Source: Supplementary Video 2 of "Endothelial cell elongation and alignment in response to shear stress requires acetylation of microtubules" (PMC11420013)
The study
The authors culture human endothelial cells with or without laminar shear stress, perturb microtubules and their acetylation with drugs or CRISPR, and examine the cells' responses to flow.

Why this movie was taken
To monitor microtubule activity when acetylation is perturbed. Confluent human aortic or umbilical vein endothelial cells were transfected with EB3-GFP (green), a marker of microtubule growth. Ten panels: top row static, bottom row flow (20 dynes/cm2, 48 h according to the supplement). Columns, left to right: control (DMSO), Tubacin (inhibitor of the tubulin deacetylase HDAC6), 5z-7-oxo (5z-7-oxozeaenol, a TAK1 inhibitor used to suppress acetylation by the tubulin acetylase aTAT1), HDAC6KO and aTAT1KO (CRISPR inactivation). Spinning disk confocal; the methods give one image every 2 s for 2 min, then denoising. No clock is printed; scale bars are drawn but their values are not legible. It is not stated whether flow was running during imaging, or its direction in the panels.

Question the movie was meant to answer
How does EB3-GFP behave in cells with each perturbation of acetylation compared with control, under static and flow conditions?

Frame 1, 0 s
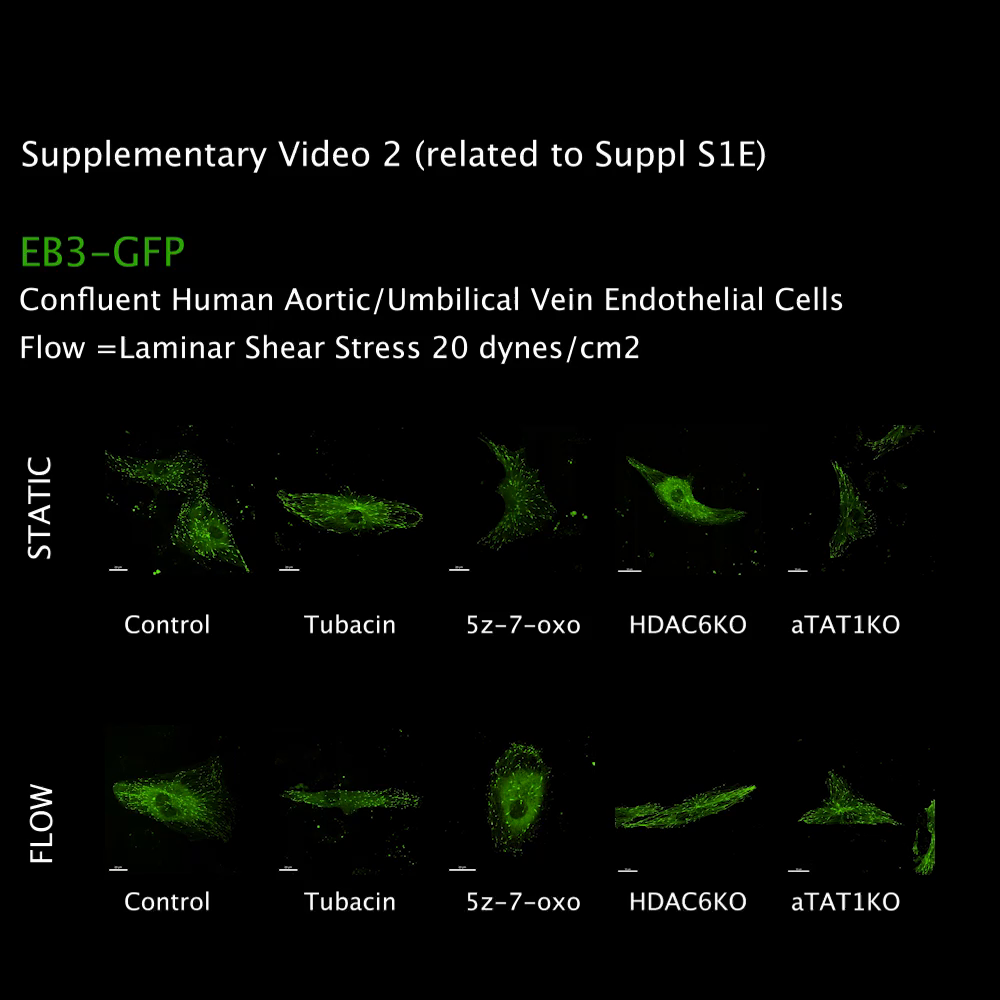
Endothelial cells line blood vessels, and their microtubules help them polarise and respond to shear stress. Each microtubule grows mainly at its plus end by adding GTP-tubulin; EB3 binds the young lattice just behind that tip and leaves as the lattice matures or growth stops. EB3-GFP therefore marks growing ends, not whole microtubules and not acetylation itself. Acetylation, added by aTAT1 inside the tube and removed by HDAC6, accumulates on long-lived microtubules and, in other work, helps them resist mechanical breakage. Tubacin and HDAC6 loss should raise it; 5z-7-oxo and aTAT1 loss should lower it. The question is whether shifting this balance alters plus-end growth, with or without flow.

At the start, cells in all ten conditions are polymerising microtubules, since each holds many EB3 spots or short streaks reaching toward the periphery. In the static Tubacin cell the streaks radiate from beside the nucleus, suggesting a centrosomal or Golgi-based array. In the flow HDAC6KO and Tubacin cells they follow the long cell axis. The diffuse haze in the flow control and 5z-7-oxo cells is probably unbound EB3-GFP, reflecting expression level and cell thickness. Neighbours in the monolayer are mostly unseen, presumably untransfected. With one or two cells per condition, shape differences cannot yet be assigned to treatment, and growth speed needs later frames.

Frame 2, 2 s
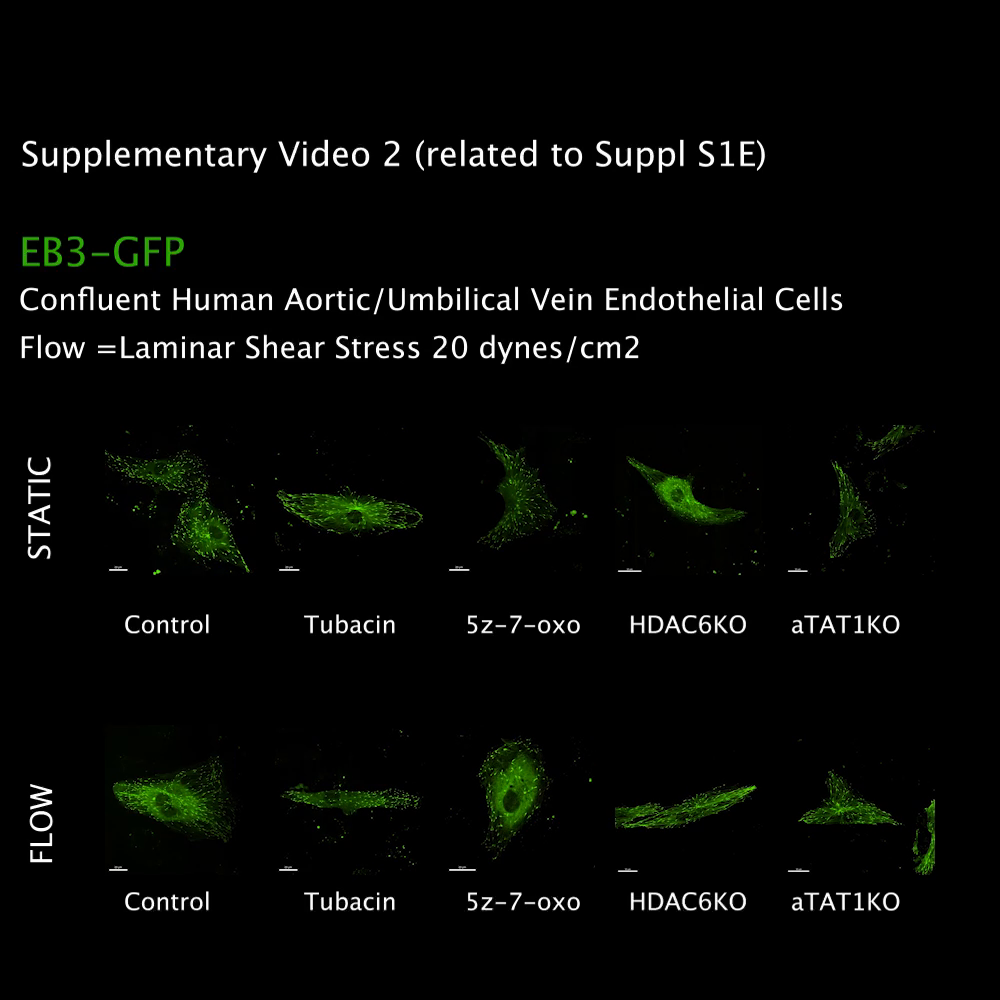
Microtubule plus ends keep growing while most cell bodies hold still. In the flow control cell, comets move on by about half a micrometre in this 2 s step, if the scale bars are 20 µm, so most of the pattern overlaps the last frame and the tips advance outward along the fan rather than rearranging. This fits tips adding tubulin and renewing their EB3 caps. The cell's lower corner also starts to brighten while its body does not, so the thin edge is probably coming into focus.

The flow 5z-7-oxo cell is the exception. Its nucleus is displaced, the lower end narrows to a tail, small dark spots appear in the cytoplasm, and its comet pattern keeps almost nothing of the previous frame, whereas most comets persist over this step in the other nine panels. An adherent cell cannot plausibly remodel this much in 2 s, and a simple sample shift would not change its outline, so the first frame probably comes from a different time. The change is not a drug response, and its comet displacements cannot be read as growth over this step.

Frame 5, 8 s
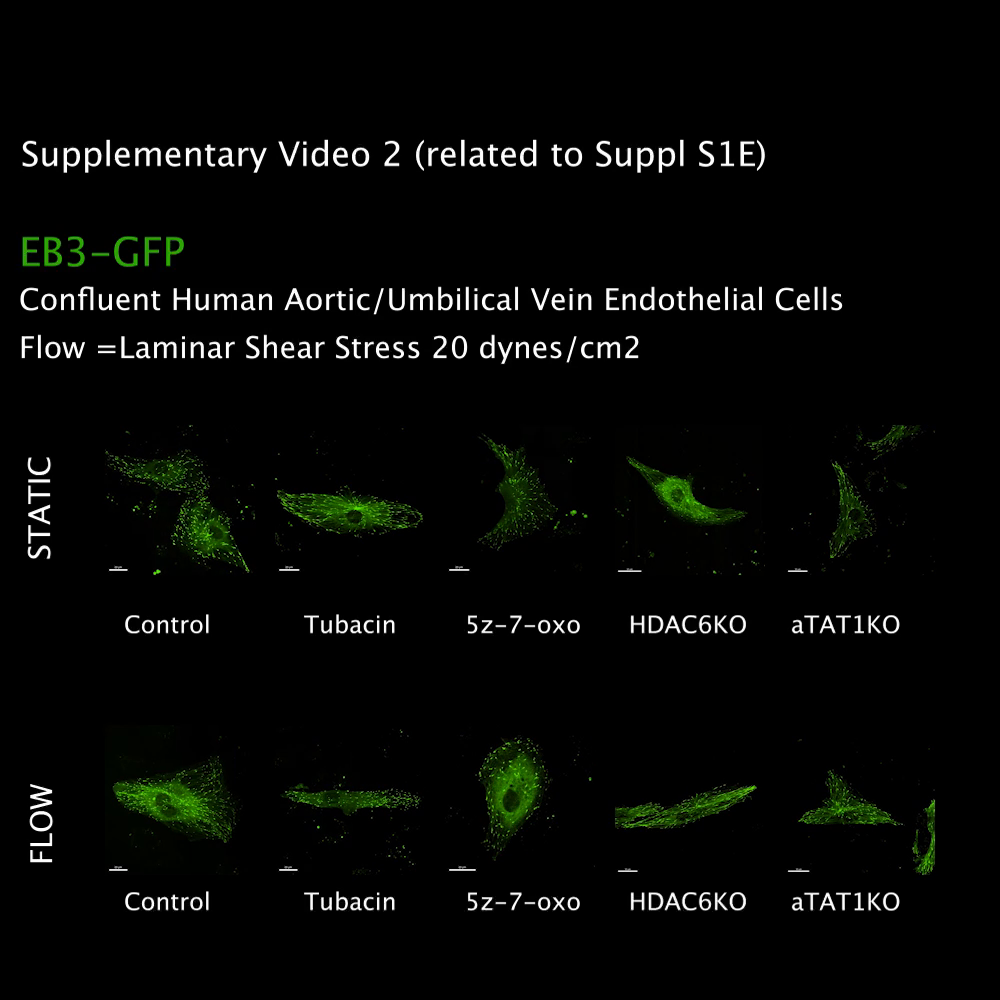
Microtubules in the flow control cell keep growing outward into the spread edge while the cell holds its shape. Tips advance roughly 1.5 µm over these 6 s, and growth probably explores and renews the cell edge rather than pushing it outward, since the outline barely moves. Comets near the margin and lower corner stand out much more than before, but the corner brightens steadily by well over half while the cell body stays even. The thin edge is therefore more likely to be settling into focus than gaining many new tips. Spots remain numerous throughout, which fits new or rescued ends replacing those that pause or shrink and lose EB3. A few spots lie over the nucleus, probably on microtubules passing above or below it, and a curved streak follows its upper edge.

The static Tubacin cell keeps its radial array, with comets curving along the margin at one end, so raised acetylation, if achieved, does not stop plus-end growth. The flow 5z-7-oxo cell holds its new shape while its comets move, as expected if only its first frame came from another time.

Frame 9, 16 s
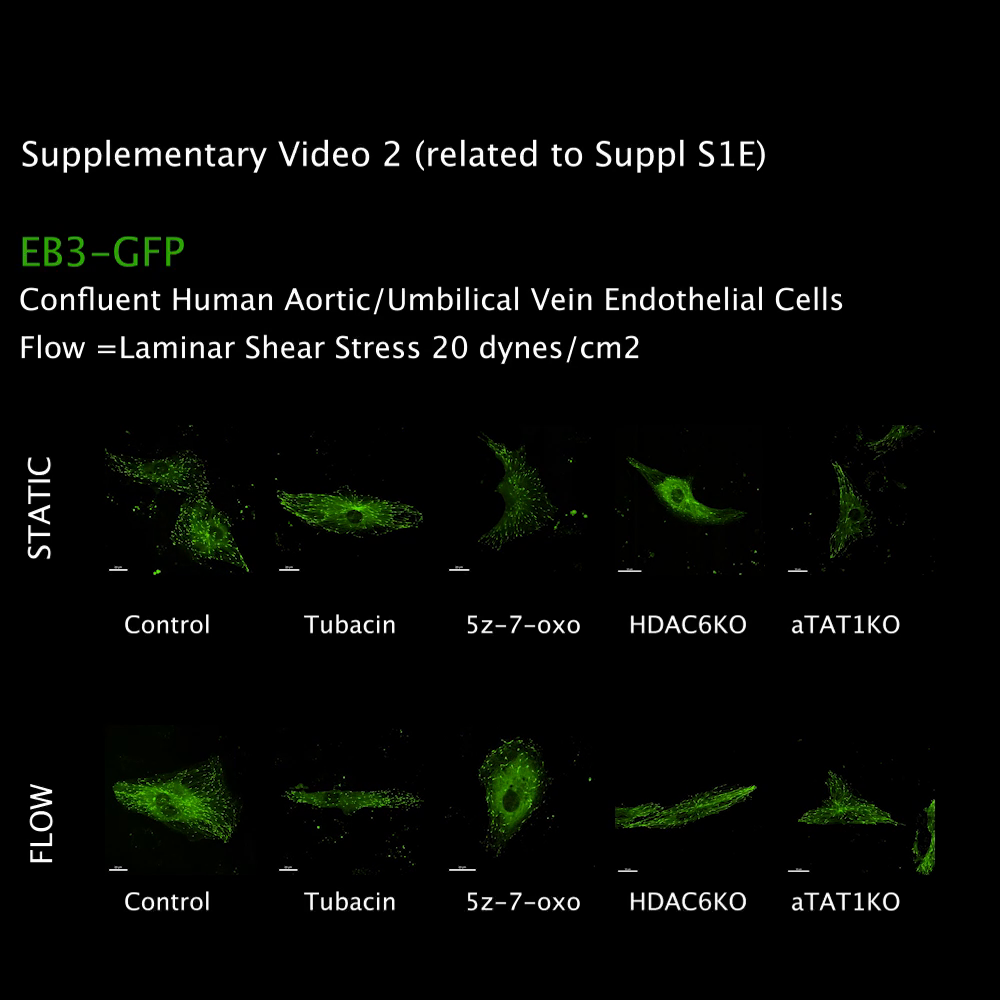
Microtubule growth looks close to steady state: individual plus ends come and go while each cell keeps its shape and a similar abundance of EB3 comets. In the flow control cell, comets have moved outward throughout the fan, and fewer bright ones lie over the nucleus. Particles outside the cell have stayed put, so this is movement inside the cell rather than sample drift. At about 0.24 µm/s, 8 s carries a tip roughly 2 µm, enough for those near the margin to arrive and lose their caps but far too little to cross the fan. The lower corner goes on brightening by more than a third while the cell body does not, so part of its apparent gain in comets is probably still the thin edge coming into focus.

Comets in the static control cell also radiate from a focus near the nucleus, so the radial array in the static Tubacin cell is not specific to HDAC6 inhibition. The flow 5z-7-oxo cell keeps its shape, and some comets run along its rounded margin, probably where the cortex bends growing tips. All three cells sustain plus-end growth.

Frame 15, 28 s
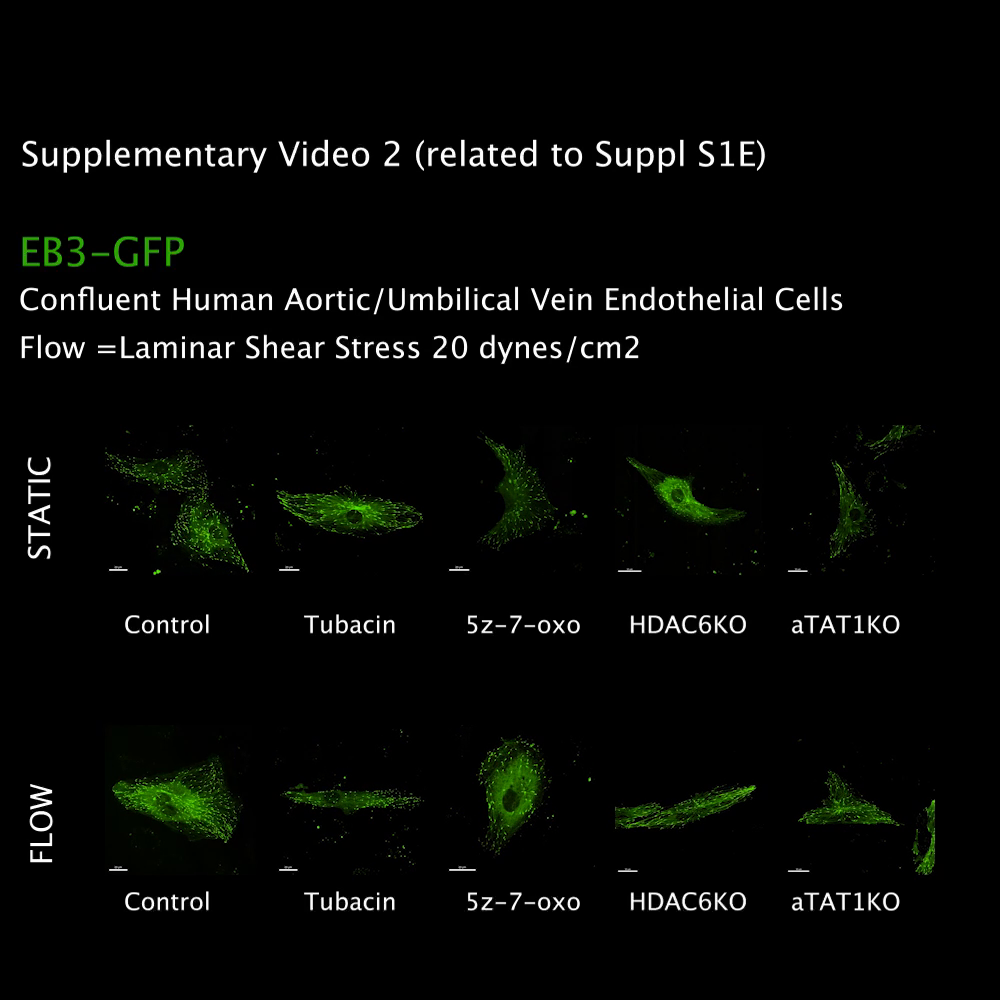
Plus-end growth continues at steady state, and the cells' overall microtubule layouts outlast the individual growing tips. Over 12 s tips in the flow control cell advance about 3 µm, so the EB3 pattern is largely replaced, yet the fan and both corners stay in place. Comets remain crowded near the lower corner, so tips probably keep arriving along similar routes as earlier ones lose their caps. That corner is still brightening, though more slowly, as if the thin edge were nearly in focus. The static Tubacin cell likewise keeps its radial array, with nearly all its tips growing away from beside the nucleus. Tips in the flow Tubacin cell grow lengthwise toward both ends.

Beside the flow control nucleus, the curved streak still follows the upper nuclear edge. It has been there since the start, long after single comets nearby have moved on, so it is more likely a lasting bundle or route than one passing cluster of tips. The thin margin below the nucleus keeps its shape and is not visibly ruffling. No treatment visibly halts growth.

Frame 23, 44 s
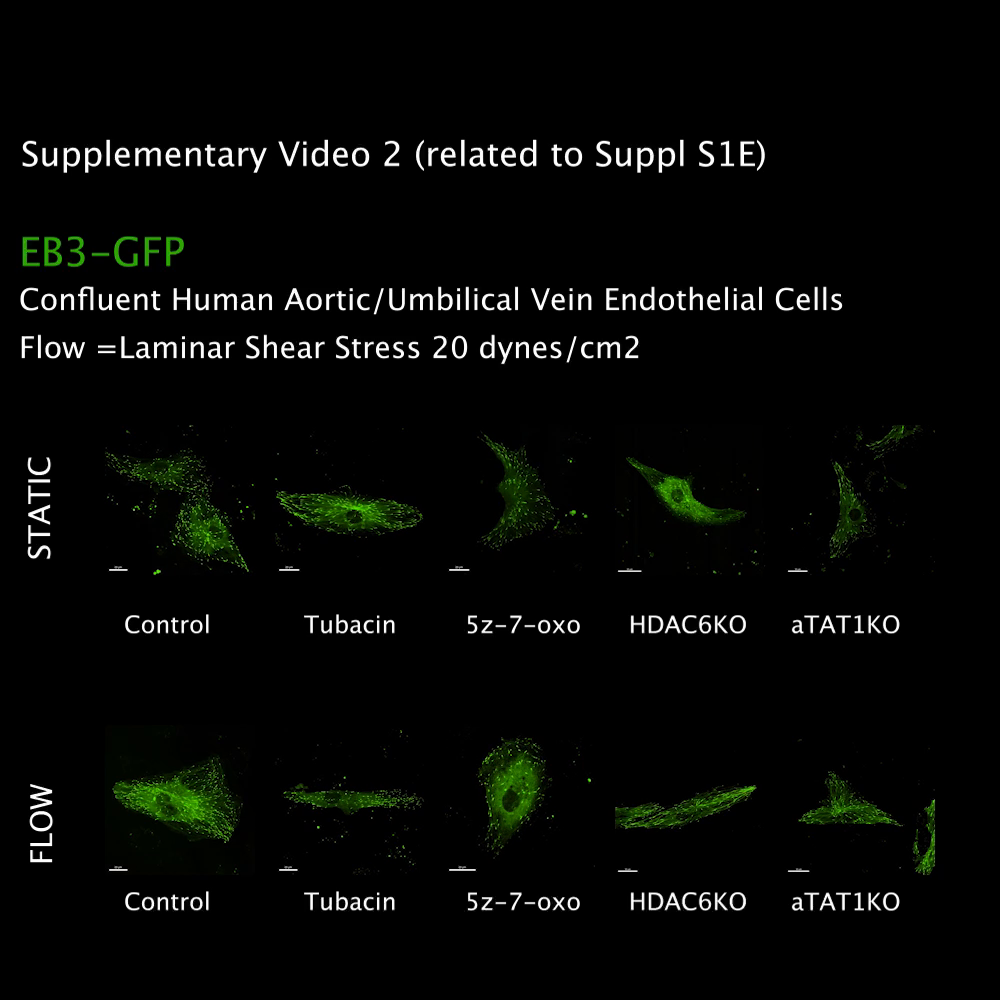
Microtubule growth continues in all ten conditions without any visible slowing over time, and new plus ends keep following each cell's existing layout. In the flow control cell, the streak along the upper nuclear edge is still present, partly masked by brighter comets around it, which again fits a lasting bundle or route. Comets still crowd the lower corner and also trace part of the adjoining margin, where tips probably bend along the cortex before losing EB3. The corner stopped brightening partway through this interval, so comet brightness there can now be compared more safely from one moment to the next. The thin flap below the nucleus has not moved.

In the static control cell, comets form a clear star around the focus beside the nucleus, supporting continued outgrowth from a probable centrosomal or Golgi-based organising centre. The static Tubacin cell keeps a similar focus, so its array shows no obvious loss of organisation or growth.

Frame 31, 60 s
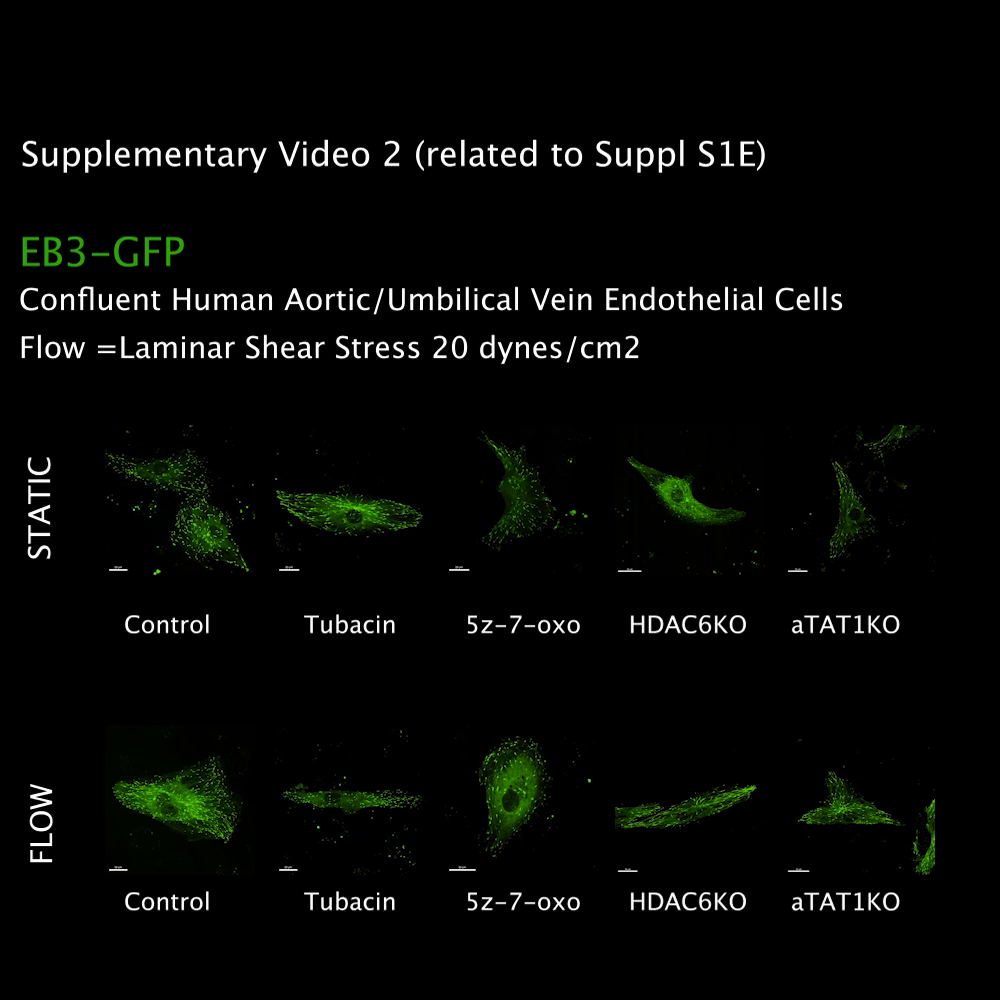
Microtubules keep growing at steady state after a minute, including in the cells meant to have low acetylation. In both aTAT1KO panels, comets still run along the cell's arms and are replaced while the cell holds its shape, and the two 5z-7-oxo cells also keep producing them. Plus-end growth therefore does not visibly depend on aTAT1, if the knockout worked. That makes sense, because EB3 reads newly added tubulin, whereas acetylation builds up on older lattice. Tips in the static and flow aTAT1KO cells advance at about 0.28 and 0.19 µm/s, against 0.37 and 0.24 in the matching controls, taking the scale bars as 20 µm. The 5z-7-oxo tips, at 0.43 and 0.32 µm/s, are not slower than control. Low acetylation, if achieved, thus has no single effect on speed here, and such differences may simply be differences between cells.

In the flow control cell, comets again crowd the lower corner, and the flap below the nucleus and the streak along the upper nuclear edge both persist.

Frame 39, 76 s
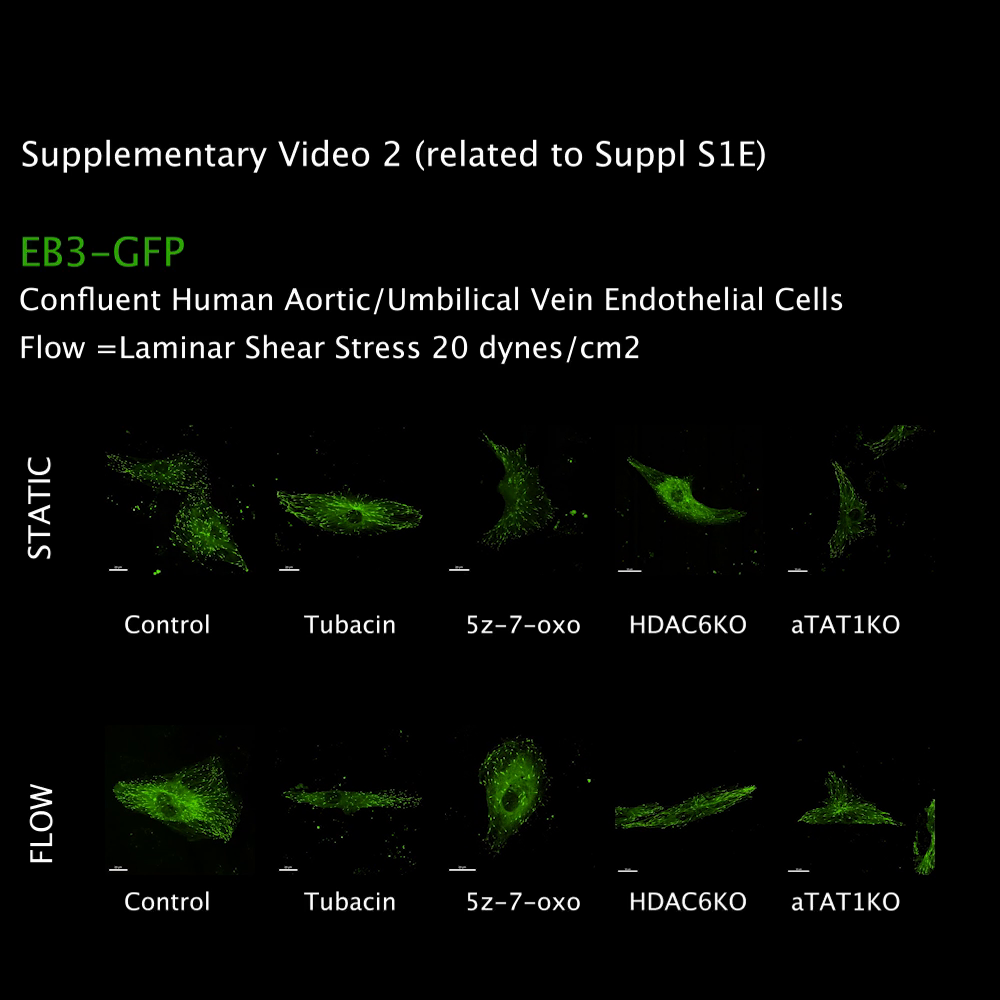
Microtubules in the cells meant to lack HDAC6 keep growing, but their plus ends advance clearly more slowly than in every other panel. In the flow HDAC6KO cell, tips creep lengthwise toward both ends at about 0.14 µm/s, against 0.24 in the flow control. In the static HDAC6KO cell many spots hardly move, and those that do advance at about 0.1 µm/s, against 0.37 in the static control, taking the bars as 20 µm and every panel as playing at the same rate. Growth therefore does not need the deacetylase, if the knockout worked, but it may slow without it. More acetylated or longer-lived lattice could contribute. So could more EB3 decorating the lattice, a different cell state or a different frame interval in these panels.

The Tubacin cells do not share the slowing, at about 0.29 and 0.34 µm/s, so losing the enzyme's activity alone is not a sufficient explanation here. In other cell types the reverse has been reported: inhibited HDAC6 slowed dynamics while depletion did little.

The flow control cell keeps its fan, crowded corner, flap and nuclear streak. The static 5z-7-oxo panel shows its opening frame again for one frame at 62 s, which is not a biological change.

